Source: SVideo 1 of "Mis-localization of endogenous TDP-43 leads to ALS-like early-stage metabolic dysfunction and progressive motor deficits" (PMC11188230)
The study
The authors used CRISPR/Cas9 to change three amino acids (KRK to AAA) in a nuclear localization sequence of zebrafish Tardbp, the counterpart of human TDP-43, a protein linked to ALS. The edit is meant to move the fish's own protein from nucleus to cytoplasm. It is studied in fish lacking the related gene tardbpl, which could otherwise compensate. Homozygous edited fish are called CytoTDP; comparison siblings carry one or no edited copy and also lack tardbpl.

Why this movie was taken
It belongs to the touch-evoked escape test at 1.5 days post fertilization. Larvae were taken out of their chorions by hand 1 h before, and tails were gently touched at least 3 times with a fine needle tip. There is no fluorescent marker. The movie opens with a title card; the blue crosshair is an overlay. The dark pointed tool is presumably the needle. The last frame carries no genotype label, so which fish appear when is unsure. Time and scale are not given.

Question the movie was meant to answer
How do larvae of each genotype respond when touched?

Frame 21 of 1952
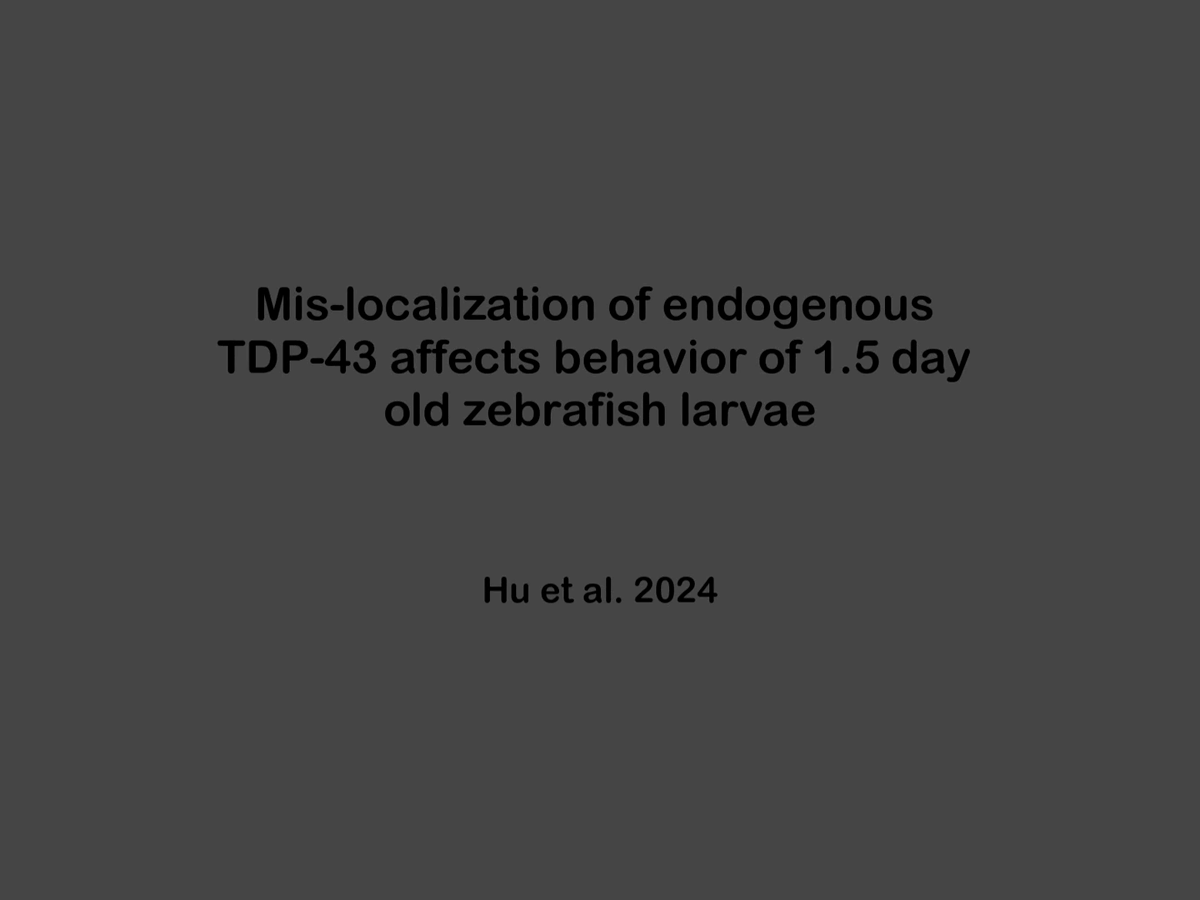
The system about to be tested is the escape circuit of a 1.5-day-old zebrafish. In work on fish of this age, a touch to the tail excites Rohon-Beard sensory neurons in the skin, whose signal passes through spinal interneurons, and probably hindbrain reticulospinal cells, to the motor neurons. These release acetylcholine onto trunk muscle, and alternating left-right contractions turn a fast body bend into a short burst of swimming. A weak response could therefore arise from failure of sensation, central relay, motor axons, synapses or muscle.

The experiment stresses this chain through Tardbp, an RNA-binding protein that normally works mostly in the nucleus, regulating splicing. Importins carry it in by recognising its nuclear localization sequence, so the KRK-to-AAA change should leave more of it in the cytoplasm. Neurons and muscle might then suffer from lost nuclear function, harmful cytoplasmic protein, or both, and without tardbpl there is no backup. Touch reads only the final behaviour, not protein location.

No larva has yet been shown: this frame is the title card, which announces that mislocalization affects behaviour. That is the authors' conclusion, so the circuit's resting state and response remain to be seen.

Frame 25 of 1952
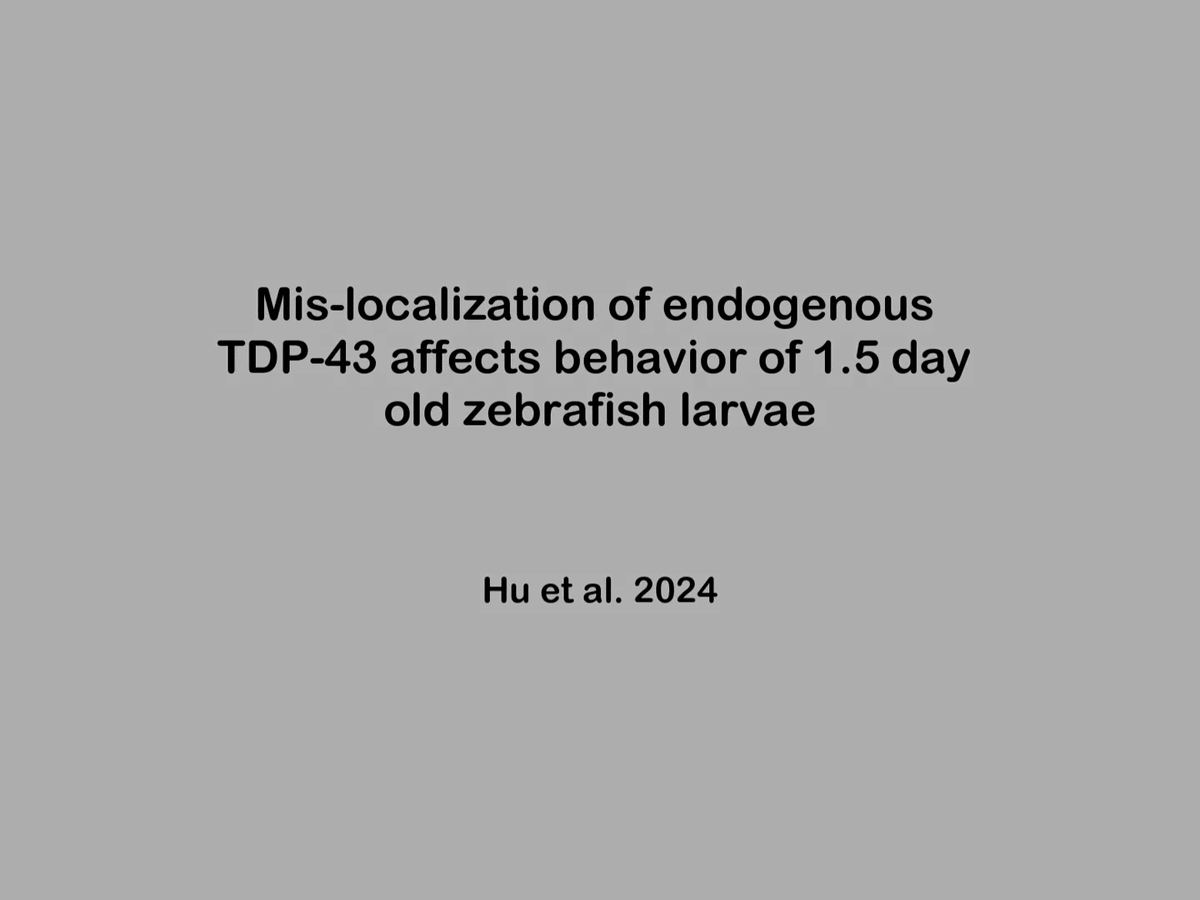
The escape circuit has still not been shown: no larva, touch or movement appears over this interval, only the title card brightening as it fades in, so nothing can yet be said about sensation, relay or muscle in either genotype.

The card's word "endogenous" does matter for reading what follows. The fish's own gene was edited, so Tardbp should still be made under its normal control, and any defect would more likely reflect where the protein sits than the flooding of cells that overexpression can cause. Even so, the edit might also alter the protein's stability or its self-regulation, since in other work nuclear TDP-43 limits its own mRNA; losing that brake could raise the total amount. The siblings also lack tardbpl, so a difference from them would point to the edit rather than to the missing paralogue alone.

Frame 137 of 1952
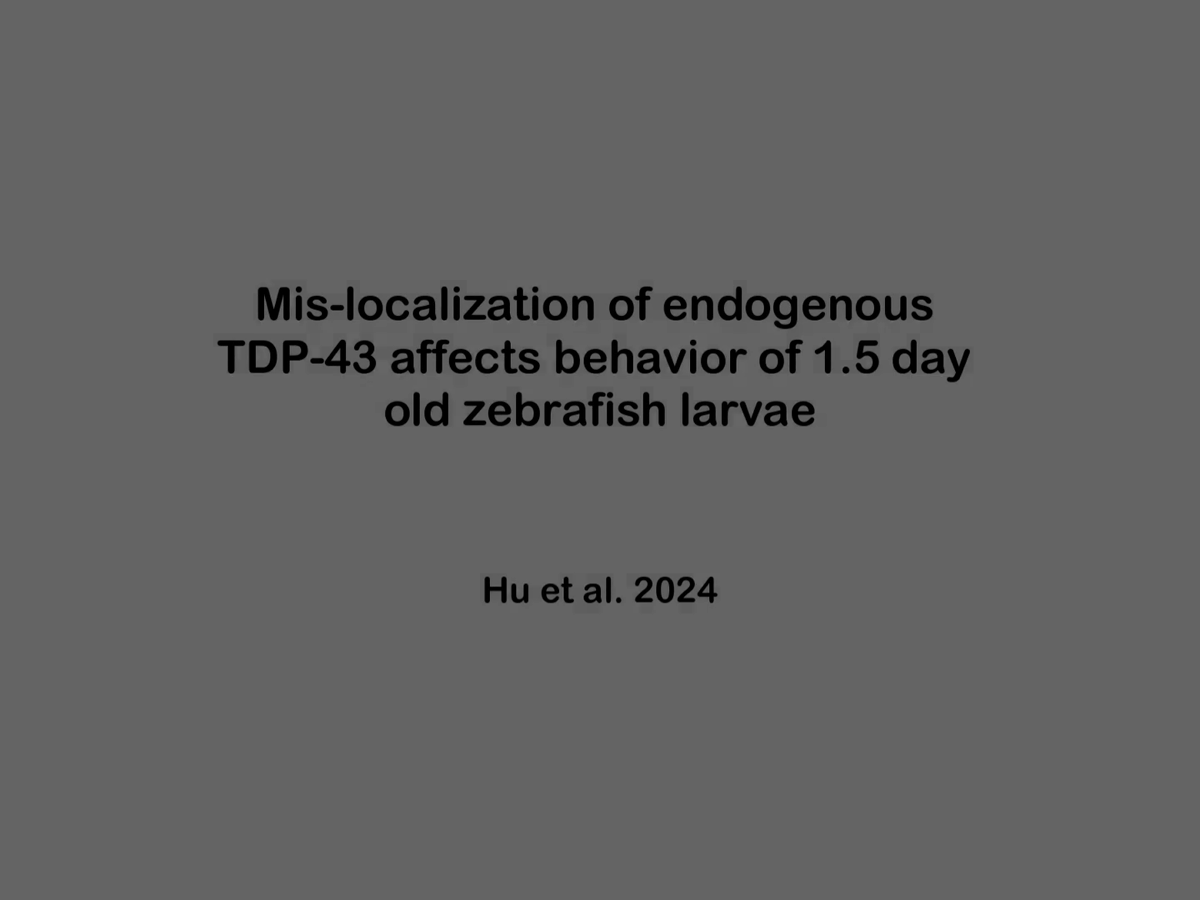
The larvae's touch circuit is still unobserved: no fish, needle or movement appears, and the title card simply fades out, so this interval adds no evidence about either genotype.

The age on the card, 1.5 days, sets what to expect. In other zebrafish work, touch first evokes coils at about 21 hours (PMC4179717), coils that follow each other on opposite sides appear at about 24 hours, and touch-evoked swimming begins at about 27 hours (PMC8492062), or 29 in some accounts. A typical larva here should therefore manage a bend followed by at least a short swim. The circuit is still maturing, though, as secondary motor neurons extend axons and neuromuscular synapses strengthen. A weak response in CytoTDP fish could therefore mean slowed development rather than degeneration of a circuit that had already formed. Bending without swimming would suggest that sensation and some motor output survive, whereas no movement at all would leave every link in doubt.

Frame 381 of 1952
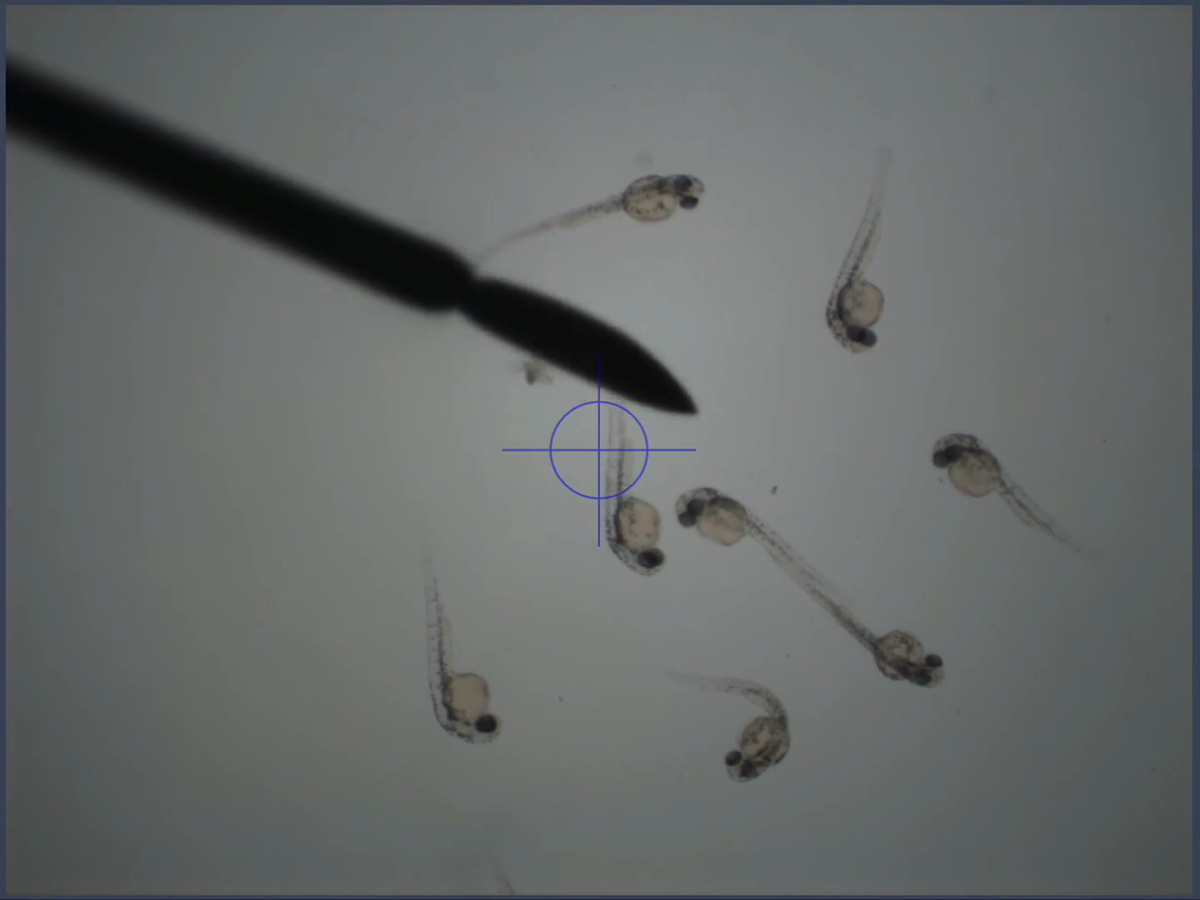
The control larvae's escape circuit works: stimulation turns resting fish into swimmers within the interval. All nine lie still until the needle reaches the tail tip of one near the edge of the group. That larva and its neighbour then leave their places, and two bodies are blurred in motion, one with its head end sharply curved. This fits Rohon-Beard input driving a strong bend and then alternating trunk contractions, though single tail beats are not resolved. The neighbour was probably bumped or stirred by the water.

A third larva, lying beside one of the swimmers, has also left its place by the end. Two swimmers have come to rest clear of the needle and one has apparently left the view, so the bursts are brief. The other six never move, which argues against spontaneous swimming.

If these controls are the siblings described, loss of tardbpl alone does not abolish the response. The needle now lies near a central larva's tail, with no response yet.

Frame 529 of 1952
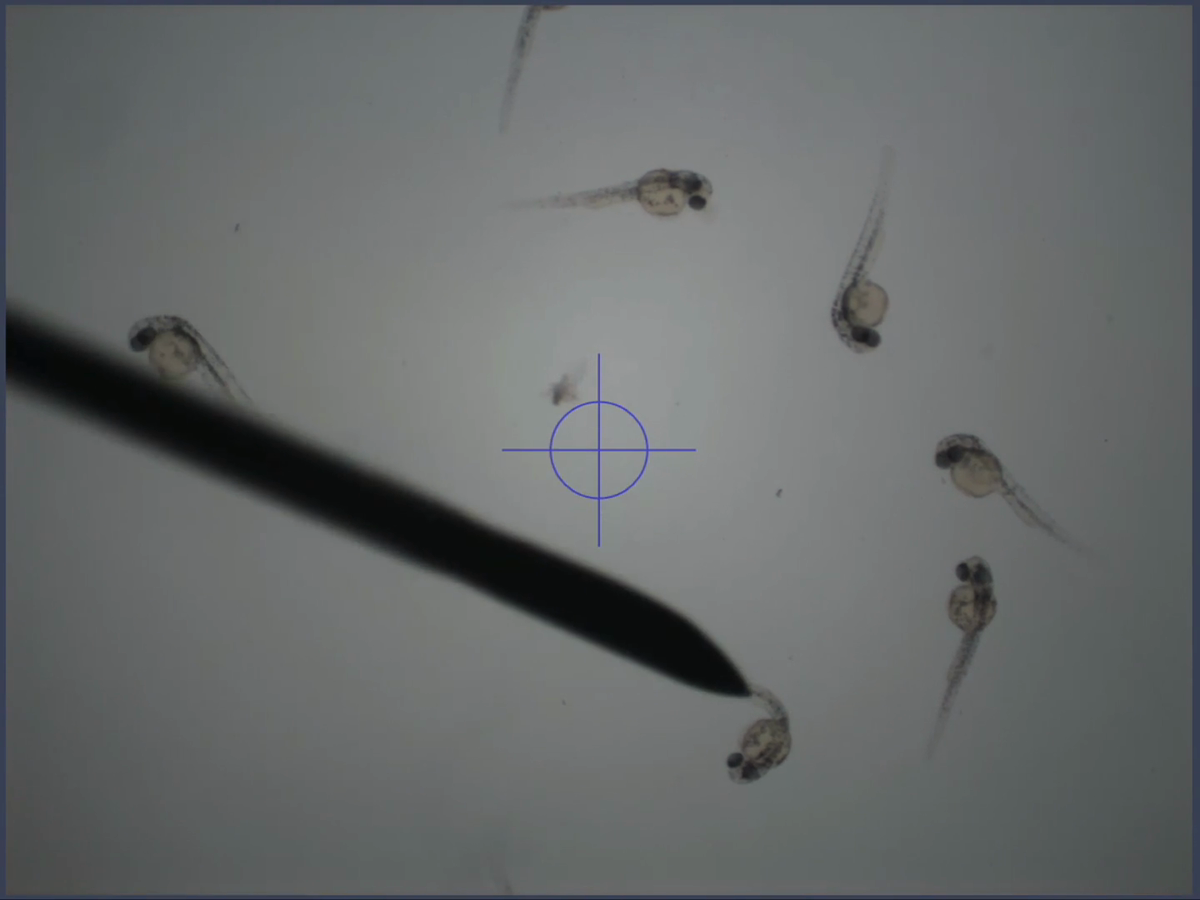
The control larvae's escape circuit fires again with each touch, so the first response was no exception. The central larva swings its head around while its tail still lies near the needle. The touching pair beside it then moves too, one of them curled into a tight, blurred bend. Those two were probably set off by a bump or water movement reaching their own skin sensory neurons. All three leave their places: one settles nearby, one ends at the edge of view, and one comes to rest well across the dish.

The next larva, with the needle at its tail tip, curls into a tight bend and is then gone from view. Bend before travel fits strong one-sided trunk contraction followed by alternating swimming, so sensation, relay and muscle all work here.

Larvae the needle has not reached stay put, apart from one slightly turned, probably nudged by a passing swimmer. That makes their stillness rest, not paralysis. A fifth larva's tail is now at the needle, without a response yet.

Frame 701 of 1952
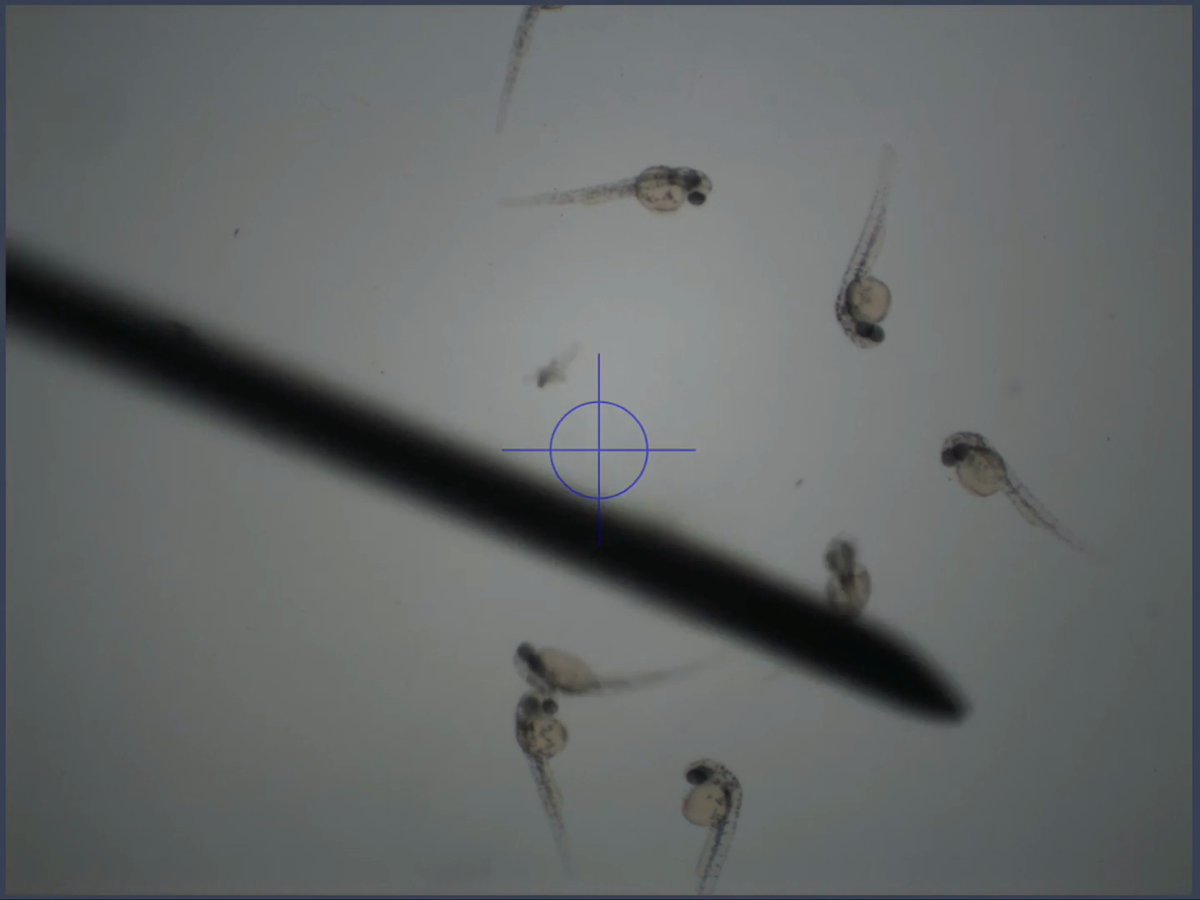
The control larvae still answer touch with movement, and one bend is now clearly active. The sixth larva lies still while the needle passes over it and while the tip rests by its tail end. It then throws its head sideways and curls, blurred, while the needle hardly moves, so its own one-sided trunk contraction makes the bend, not a push. This fits Rohon-Beard input reaching motor neurons and muscle at the tail.

The fifth larva leaves later after the tip arrives, first straightening its tail slightly. A blurred, then resting larva about a body length away is probably the same animal. Its wait should not be read as a slow circuit: the recording holds the same picture for many frames here, with only about six new pictures during the wait, so its delay is unknown. The needle may also have pressed too lightly.

Larvae at the far side stay at rest even when the tip comes close to one's head, supporting mechanical contact rather than the needle's shadow as the trigger.

Two other larvae came into view without a visible touch, probably earlier swimmers returning. A disturbance out of view or a spontaneous bout could explain this, so not every movement here can be assigned to the needle.

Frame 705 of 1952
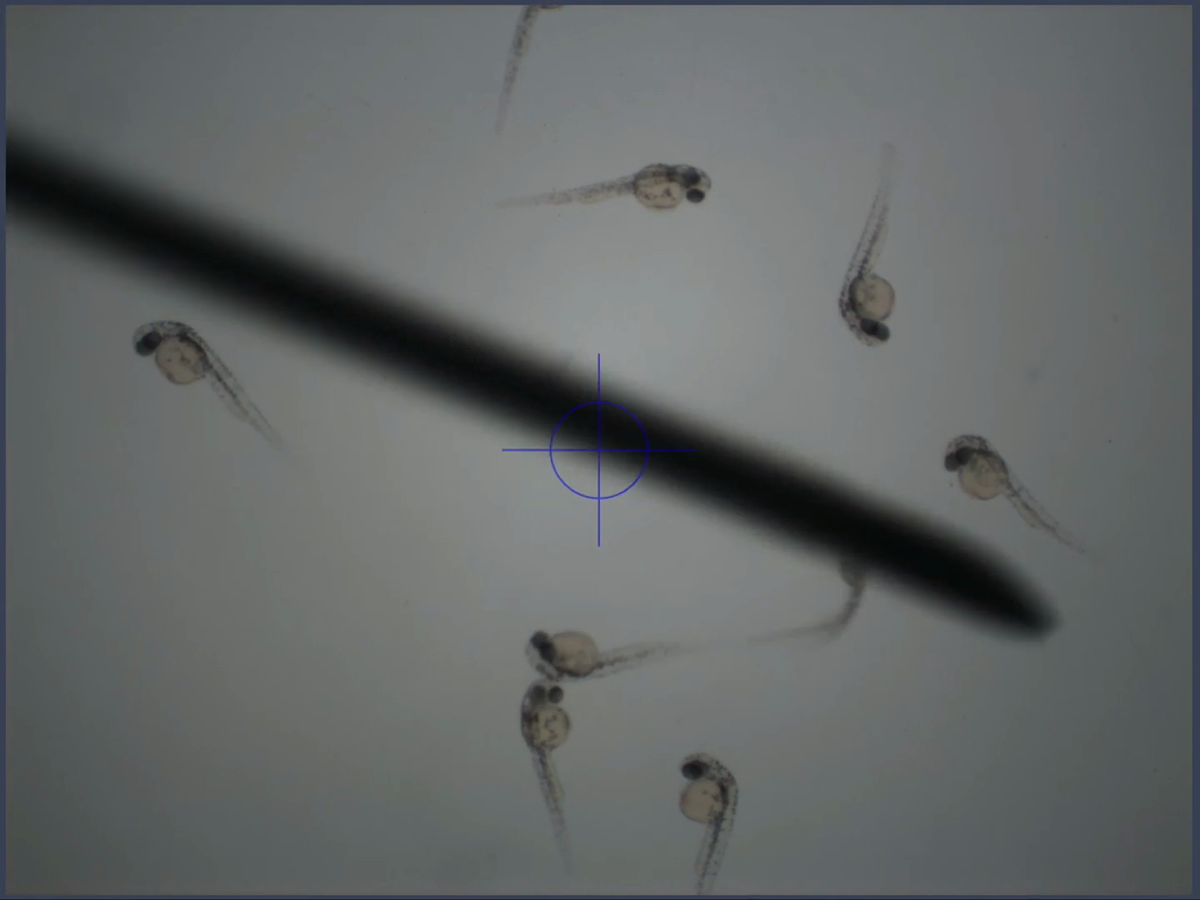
The control larva beside the needle keeps its trunk bent, continuing an escape that had already begun. It was curled before the needle started to withdraw, so the bend itself is muscle contraction. The moving shaft now hides most of the body; only the strongly curved tail shows beside it, coming out about where the body lay just before, so the larva has not yet swum clear. The shaft, or the water it drags, may add to any shift over these few frames.

The touching pair nearby shifts slightly together, the upper one rolling a little, without visible tail beating, which suggests passive water drag. Distant larvae stay at rest. One resting larva newly visible was hidden beneath the shaft, so its appearance is not evidence of swimming.

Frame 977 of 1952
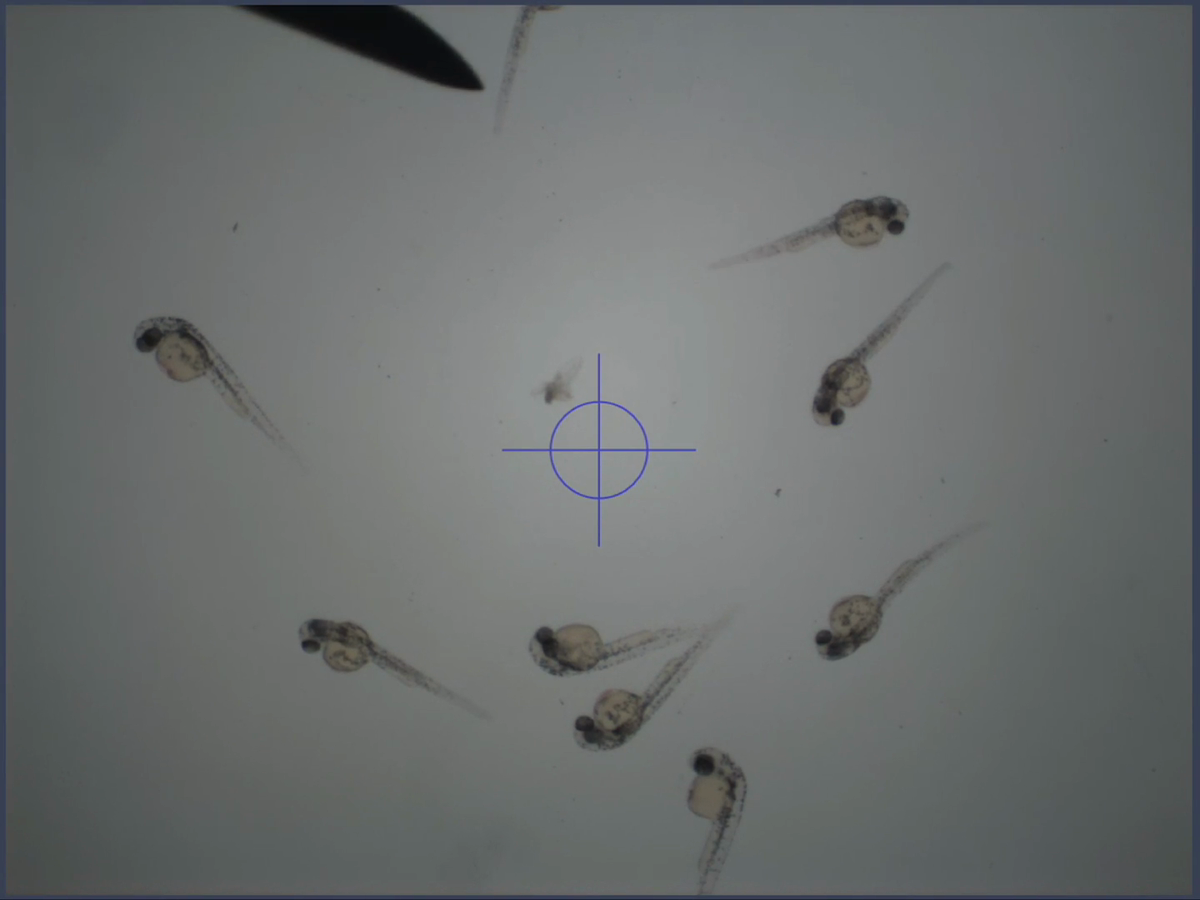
The control larvae's escape circuit keeps working, and one escape sets off others. The already bent larva swims on, bent and blurred, once the shaft lifts off it. Its head meets a resting neighbour that has kept its posture after the shaft passed, and only then does that neighbour curl too. The bump has probably excited the neighbour's own skin sensory neurons. Both swim while tangled, so their identities are lost; one settles nearby, and the other swims on about two body lengths to the touching pair. As it stops, the lower larva of that pair is displaced too, probably by another bump. Its partner barely shifts, so disturbance does not always evoke swimming.

Two more touches show onset and recovery. One larva holds still until the needle reaches its tail tip, then turns and shifts about half a body length. The next also waits until its tail tip is reached, bends into a strong blurred curve, and settles straight about a body length away. Stopping so soon suggests that the touch triggers a brief volley from the spinal motor circuits, not sustained swimming.

Untouched larvae elsewhere stay at rest. The needle now lies beside another tail, without a response yet.

